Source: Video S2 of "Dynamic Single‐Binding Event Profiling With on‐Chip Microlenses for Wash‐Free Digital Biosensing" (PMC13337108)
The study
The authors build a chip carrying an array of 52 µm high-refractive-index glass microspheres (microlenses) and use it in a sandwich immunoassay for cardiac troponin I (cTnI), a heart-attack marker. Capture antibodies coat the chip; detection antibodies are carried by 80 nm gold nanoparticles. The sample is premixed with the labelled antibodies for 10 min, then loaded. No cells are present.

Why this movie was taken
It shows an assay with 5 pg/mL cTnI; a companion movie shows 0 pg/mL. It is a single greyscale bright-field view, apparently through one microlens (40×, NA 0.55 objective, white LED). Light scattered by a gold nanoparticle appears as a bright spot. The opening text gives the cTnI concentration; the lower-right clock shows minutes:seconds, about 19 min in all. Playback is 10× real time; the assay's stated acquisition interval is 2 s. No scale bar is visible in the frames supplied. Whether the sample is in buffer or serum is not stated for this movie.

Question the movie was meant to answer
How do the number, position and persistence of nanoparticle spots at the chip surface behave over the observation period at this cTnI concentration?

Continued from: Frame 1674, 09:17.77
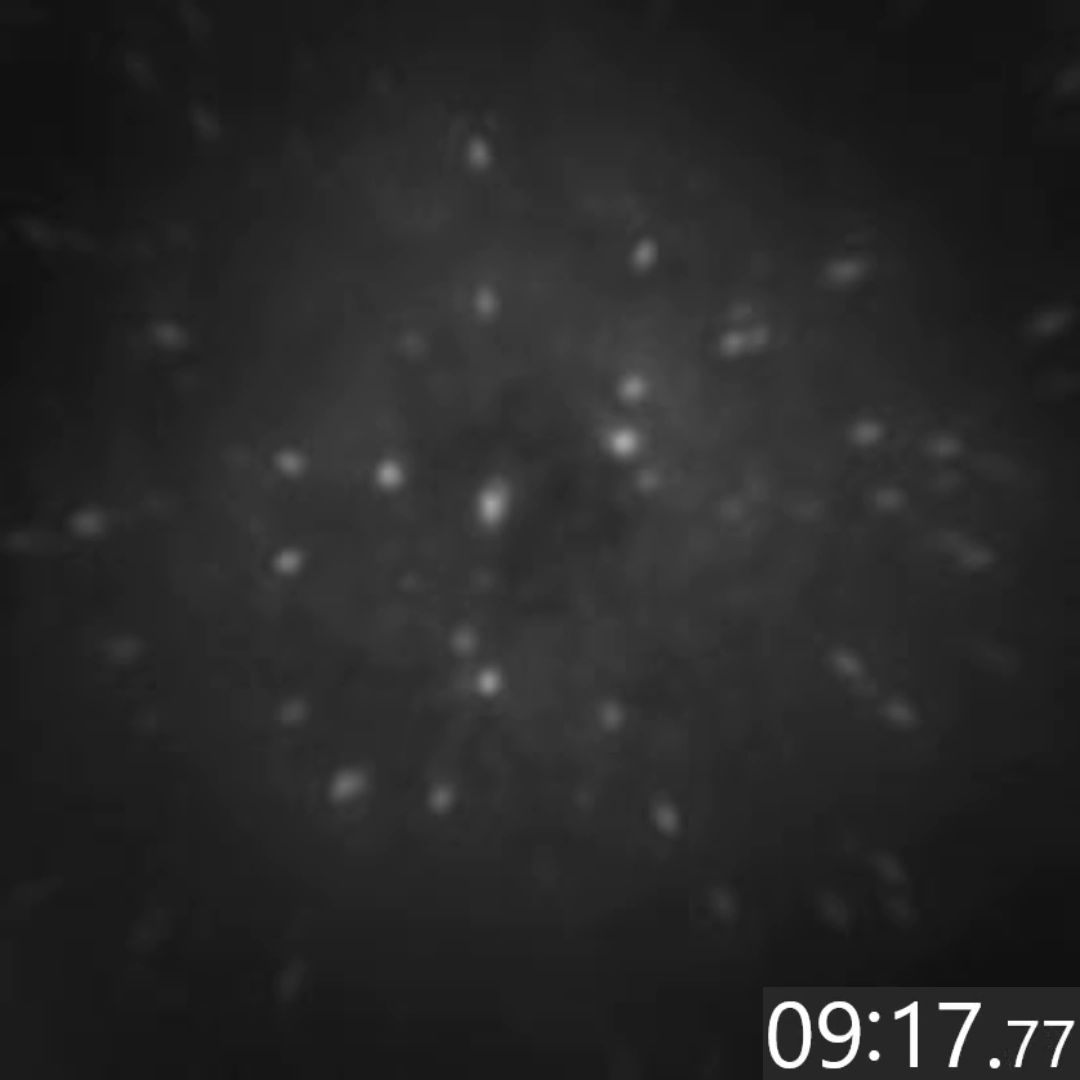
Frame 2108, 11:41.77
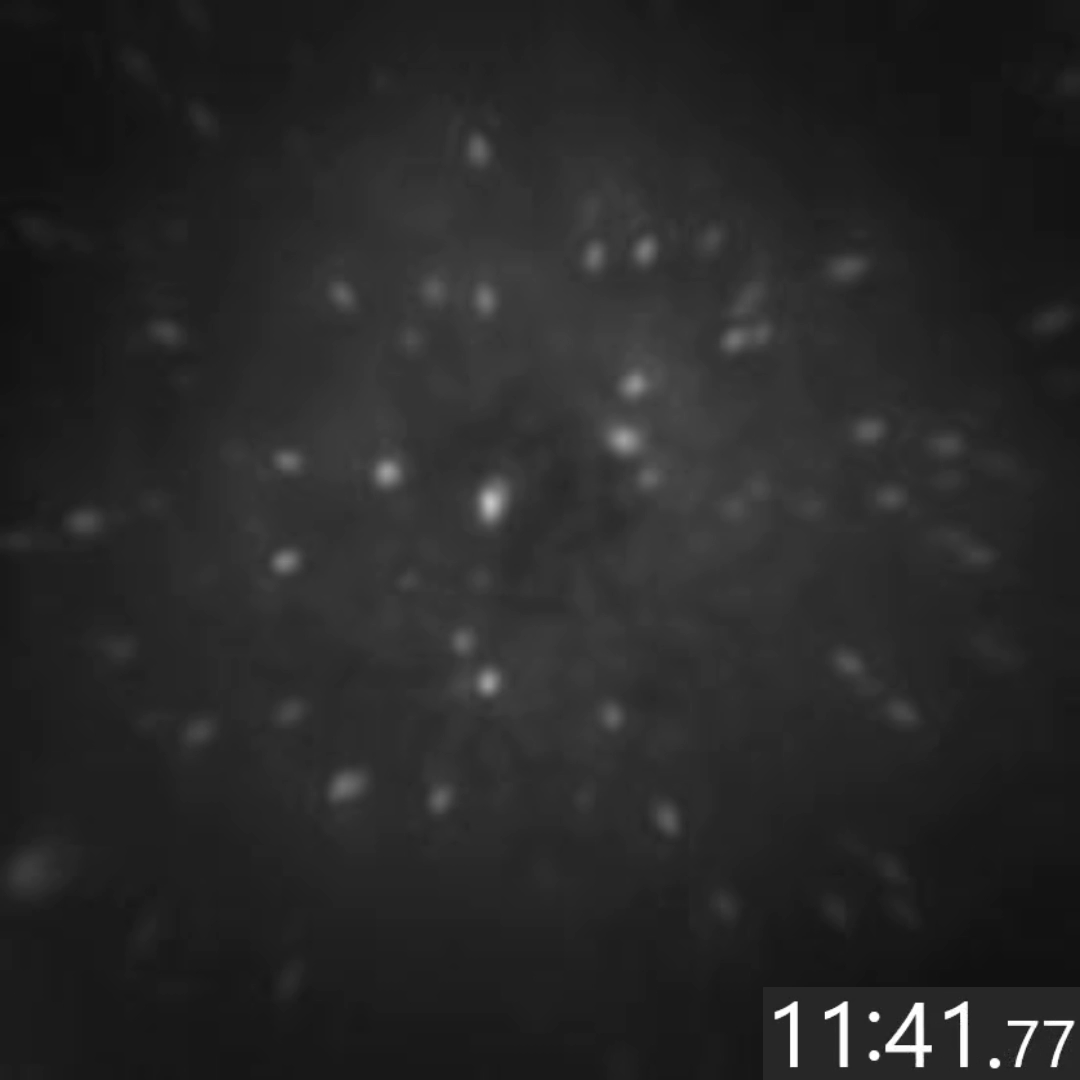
The surface is still capturing nanoparticles with no clear release and no sign of saturation. Two particles settle in the upper part of the lens view by 9:41, one of them beside a long-held neighbour, and another joins an older spot above the dark centre by 10:53; all three stay. Beside the established close pair, a faint signal becomes brighter and elongated by 10:29 and remains so, probably because a second particle landed within its blur. A broad, dim signal at the lower-left margin lasts from about 10:53; it could be a small gold cluster or one particle blurred by the lens edge. Newcomers at the upper right and lower left are too recent to judge.

Several arrivals fall in the upper half, but so few could cluster by chance; uneven capture-antibody coating is only a possibility. The central signal brightens by roughly 40% over this interval, gradually and without a step, while long-held neighbours brighten slightly too. That argues for a slow focus change, or a small move on its tether, over a newly landed partner. The bright spot to its right broadens a little. Steady retention suits cTnI sandwiches, though strong nonspecific adhesion remains possible.

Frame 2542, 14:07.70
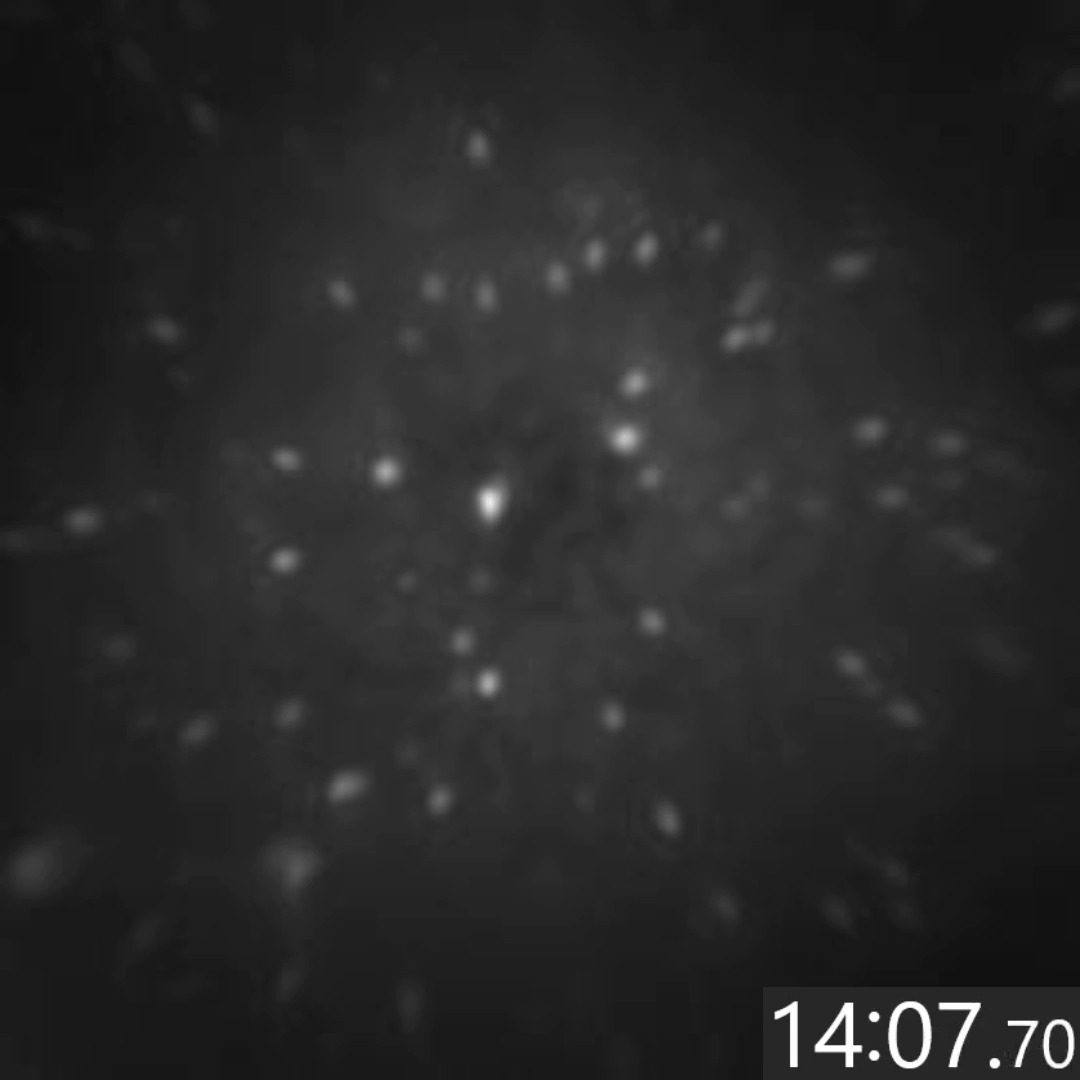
The surface is still collecting nanoparticles after 14 minutes, with no clear release and no plateau. A particle settles below and right of the dark centre by 12:05, and another joins the upper row by 12:53; both stay. A broad, dim signal also arrives at the lower left by 12:53 and persists while its shape fluctuates, perhaps a small gold cluster, several unresolved particles or a loosely held one. Fainter arrivals beside the bright spot below the centre, and later toward the lower left, are less certain.

The long-held signal right of the dark centre, broadened since 10:29, becomes compact and brighter by 14:07. Losing an unresolved partner should dim it, so this reversal favours a particle shifting on its tether or changing height over a stable gain of a neighbour. Its continued hold shows that a particle can move locally without leaving.

Continuing capture suggests that free particles and binding sites both remain, but cannot tell cTnI sandwiches from gradual nonspecific adhesion.

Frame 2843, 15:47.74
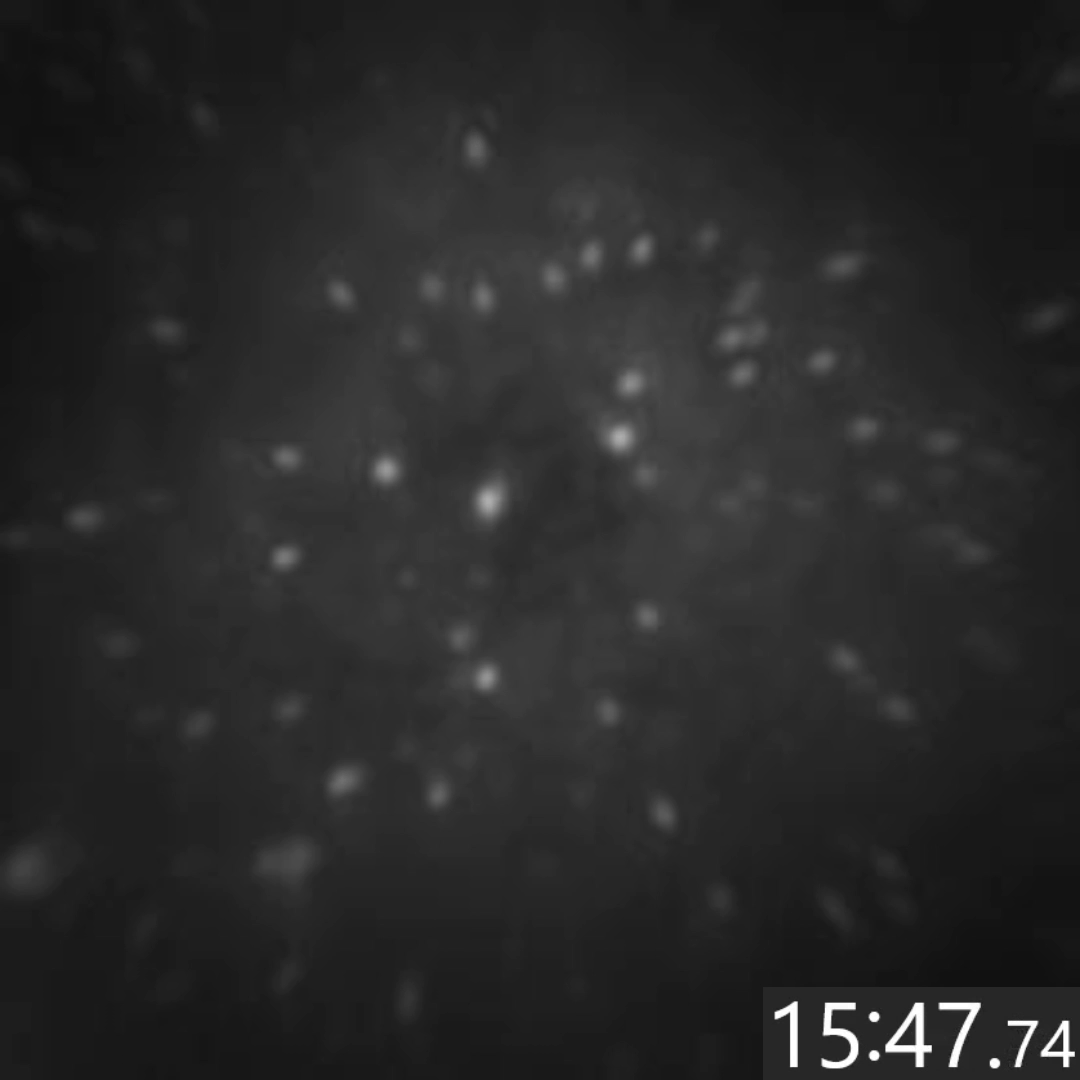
The surface captures two more nanoparticles, again without a clear release. One settles just below the established close pair. It is faint and blurred at 14:23 but compact by 14:39, its signal roughly doubling over some 20 s, as expected if the particle hovered or was loosely tethered before being held more firmly, although video compression could also soften a new spot. A second lands to its right by 14:39. Both stay for over a minute, longer than the earlier visitors.

The bright central signal stays strong until 15:45, then loses about 40% of its brightness within one acquisition. Nothing need have left the chip: held particles around the centre dim in the same step, by roughly 15 to 25% for many of them, while many toward the rim keep their brightness or gain some. A change of focus across the curved lens field gives that pattern, whereas particles releasing independently would not do so together. The lower-left signal stretches sideways while staying put, still fitting a loose cluster or several close particles.

Capture therefore continues past 15 minutes, with its molecular link still unresolved.

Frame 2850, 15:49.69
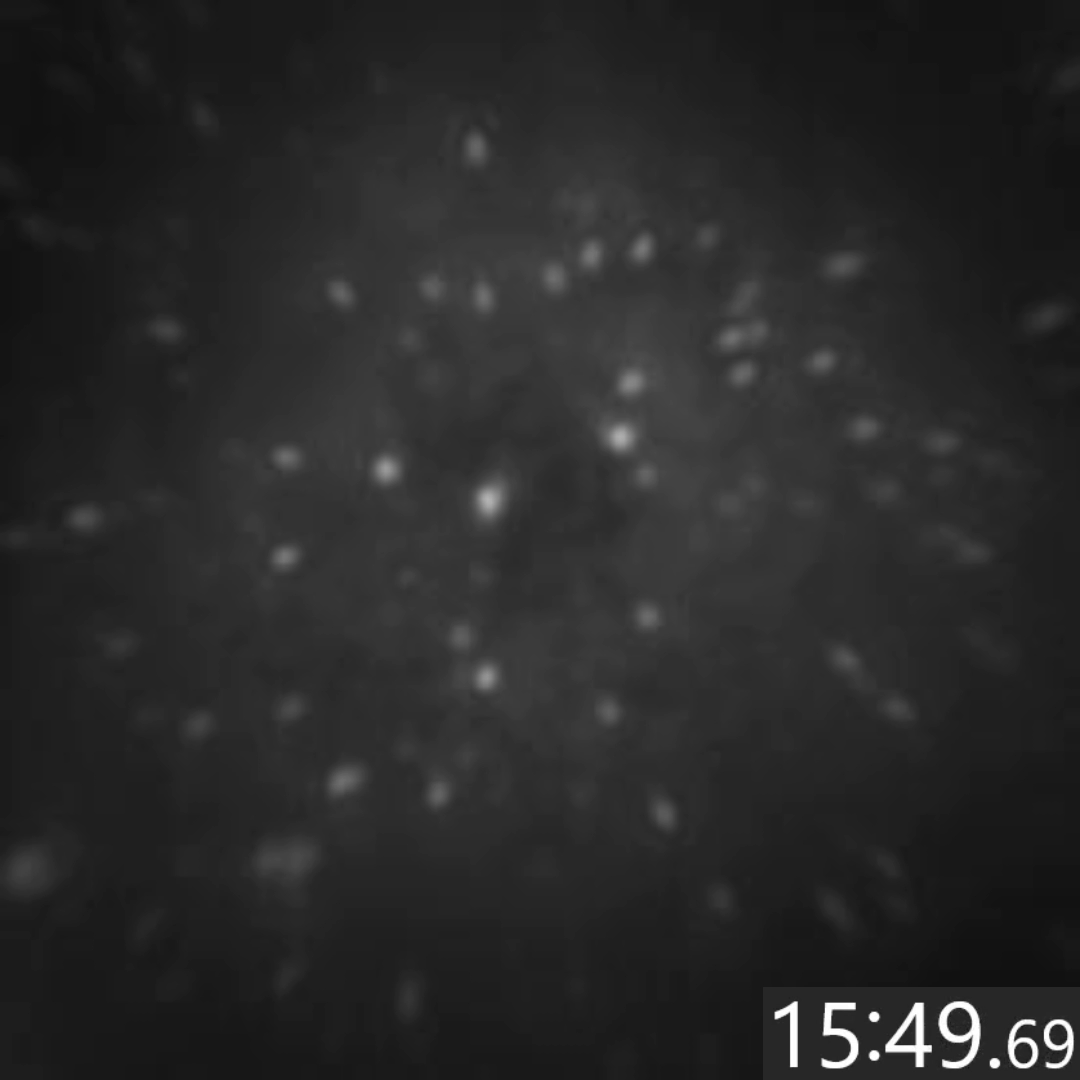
No nanoparticle clearly arrives at or leaves the surface over these two seconds. The held particles, including the close pair and the newcomer just below it, keep their places while a free particle could have wandered several micrometres, so the surface links still hold.

The bright central signal keeps the dimmer, elongated form it took by 15:47, and its neighbours around the centre have not regained brightness either. The change was therefore a lasting one shared by the inner particles, as a new focus position would give, and is not evidence that the central particle lost a partner. The broad lower-left signal looks slightly more two-lobed without moving away, which would suit two or more loosely held particles close together, although the difference is near the level of compression noise.

A quiet interval this short does not show that capture has stopped, because earlier arrivals were separated by many seconds, and it says nothing new about whether cTnI forms the links.

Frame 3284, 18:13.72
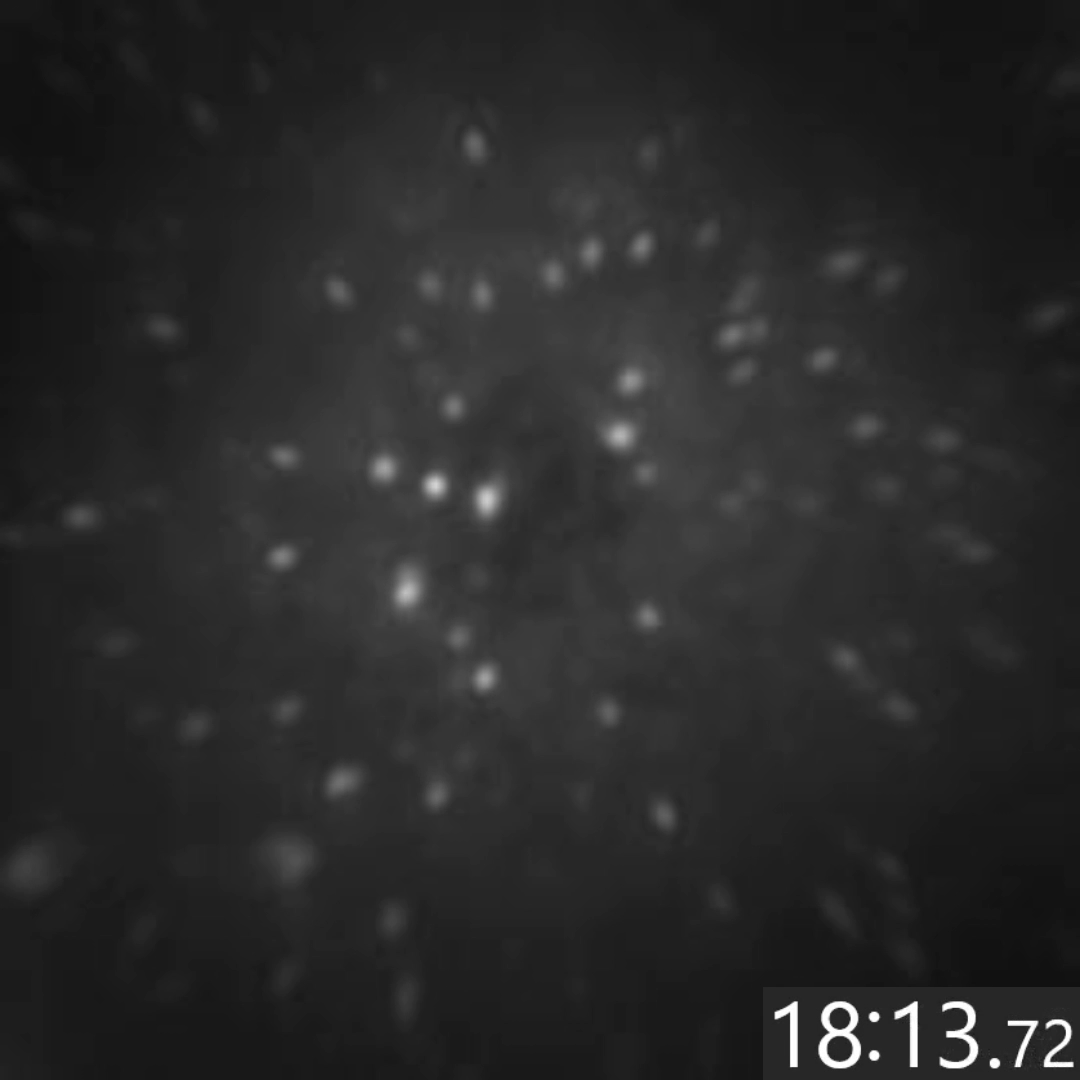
The surface is still capturing nanoparticles after 18 minutes, several beside its dark centre, without a clear loss of older ones. At about 16:21 a broad, dim signal appears at the centre's lower-left edge, over a faint older spot, and within some 20 s becomes bright, compact and slightly elongated, then persists. A particle or small gold cluster that first hovered and then settled could explain this, as could a second landing. A compact particle lands left of the central signal by 17:46 and stays. Fainter arrivals at the lower left, top and upper right also appear held, while a spot above the dark centre, present only since about 18:08, is untested. A dim particle right of centre at 16:37 is seen in one acquisition only, so it is another visitor.

The central signal does not regain its earlier brightness: it stays at roughly 60 to 65% of its level before 15:47, and its long-held neighbours also stay dimmer, as the new focus would predict. The broad lower-left signal rounds up without leaving, which fits loosely held particles rearranging.

No plateau is evident, so free particles and binding sites probably remain; persistence still cannot identify cTnI as the link.

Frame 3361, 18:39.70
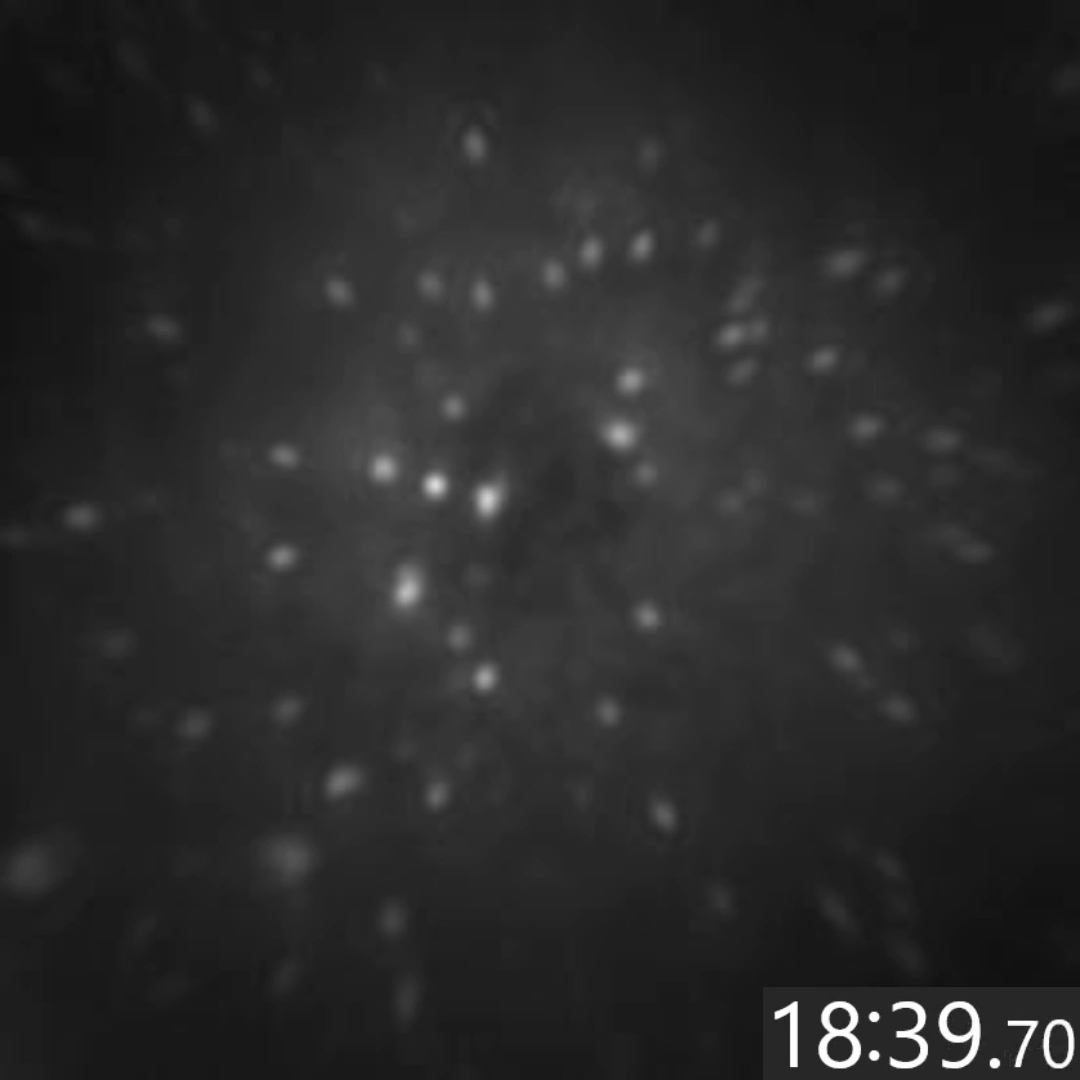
The surface holds its nanoparticles through these 26 s, with no clear landing or release. The spot above the dark centre that was untested at 18:13 stays put throughout, whereas earlier visitors passed within a single acquisition, so it now looks held rather than passing. The newcomers beside the dark centre also keep their places. The central signal's faint extension toward the upper right becomes slightly clearer, but this is too subtle to separate a tether shift from an unresolved neighbour.

A diffuse glow wanders around the fixed spots: it comes in from the lower left at about 18:29 to 18:33, lies below the central signal at 18:35, almost fades at 18:37 and is left of the centre at 18:39. Its jumps of position while the held particles stay still suggest scatterers diffusing out of focus above the surface, perhaps one large one, so the supply is not exhausted. Uneven illumination would not move in this way.

Since arrivals are irregular, a half-minute pause does not establish a plateau. Whether cTnI makes the links still depends on the 0 pg/mL comparison.

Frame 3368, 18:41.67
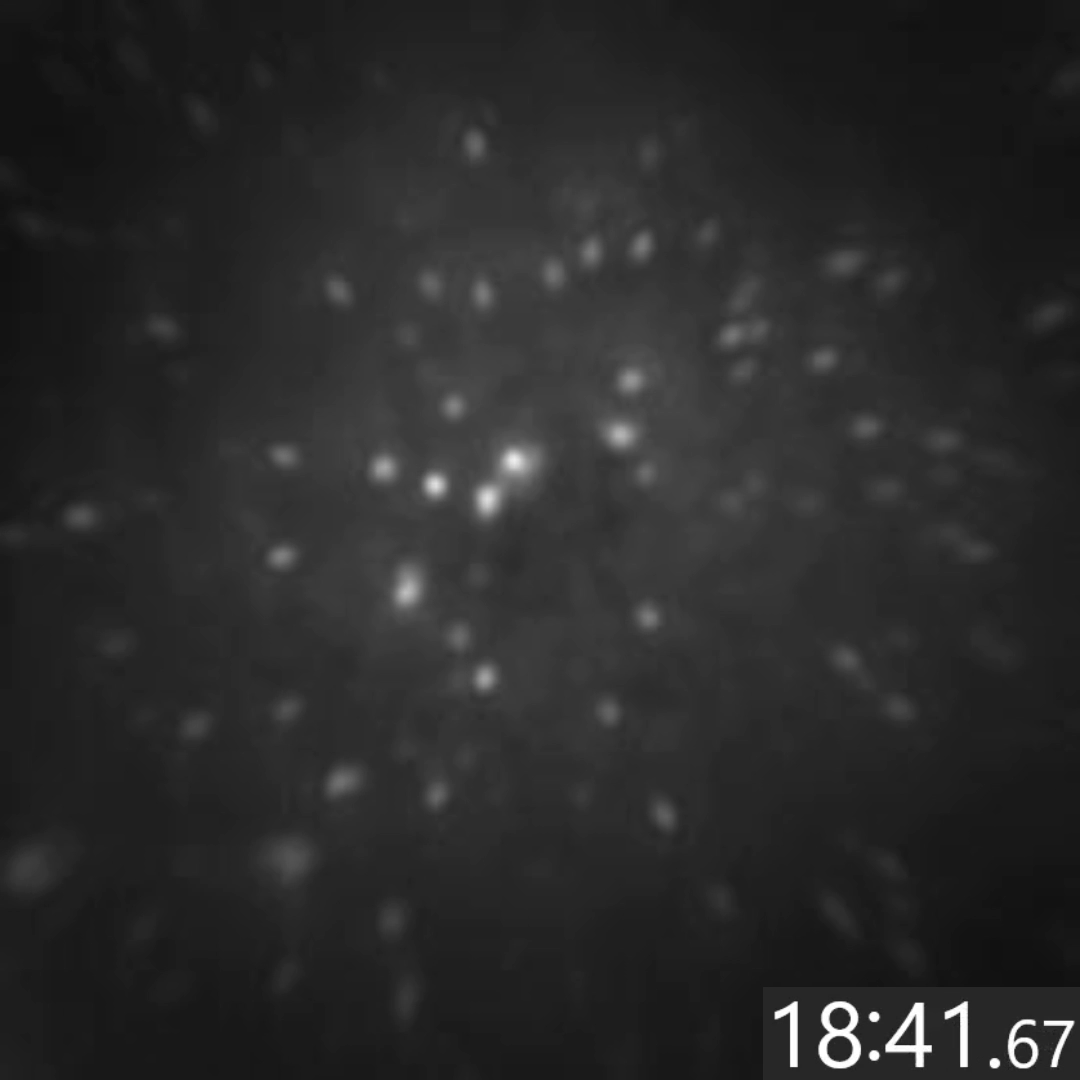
The surface gains a bright new nanoparticle signal just above and right of the central signal within two seconds. The central signal keeps its place and much of its brightness, so this is a scatterer coming down from the solution rather than the held one moving. The diffuse glow that had been wandering around the centre, last seen to its left at 18:39, is no longer there, so the newcomer is probably that scatterer reaching the surface. A single step between acquisitions is expected, because diffusion over the last micrometre takes a fraction of a second.

The newcomer has a compact core with a dimmer flank on its far side. One particle that moved and then paused during the exposure could produce this, as could a small gold cluster or a second particle slightly out of focus. The central signal's faint extension, which points this way, is unlikely to have been the newcomer hovering, because it had already been visible for more than two minutes.

Neighbouring particles stay held, so refocusing is unlikely. The arrival shows that supply continues, but brightness does not prove capture, and its persistence is untested.

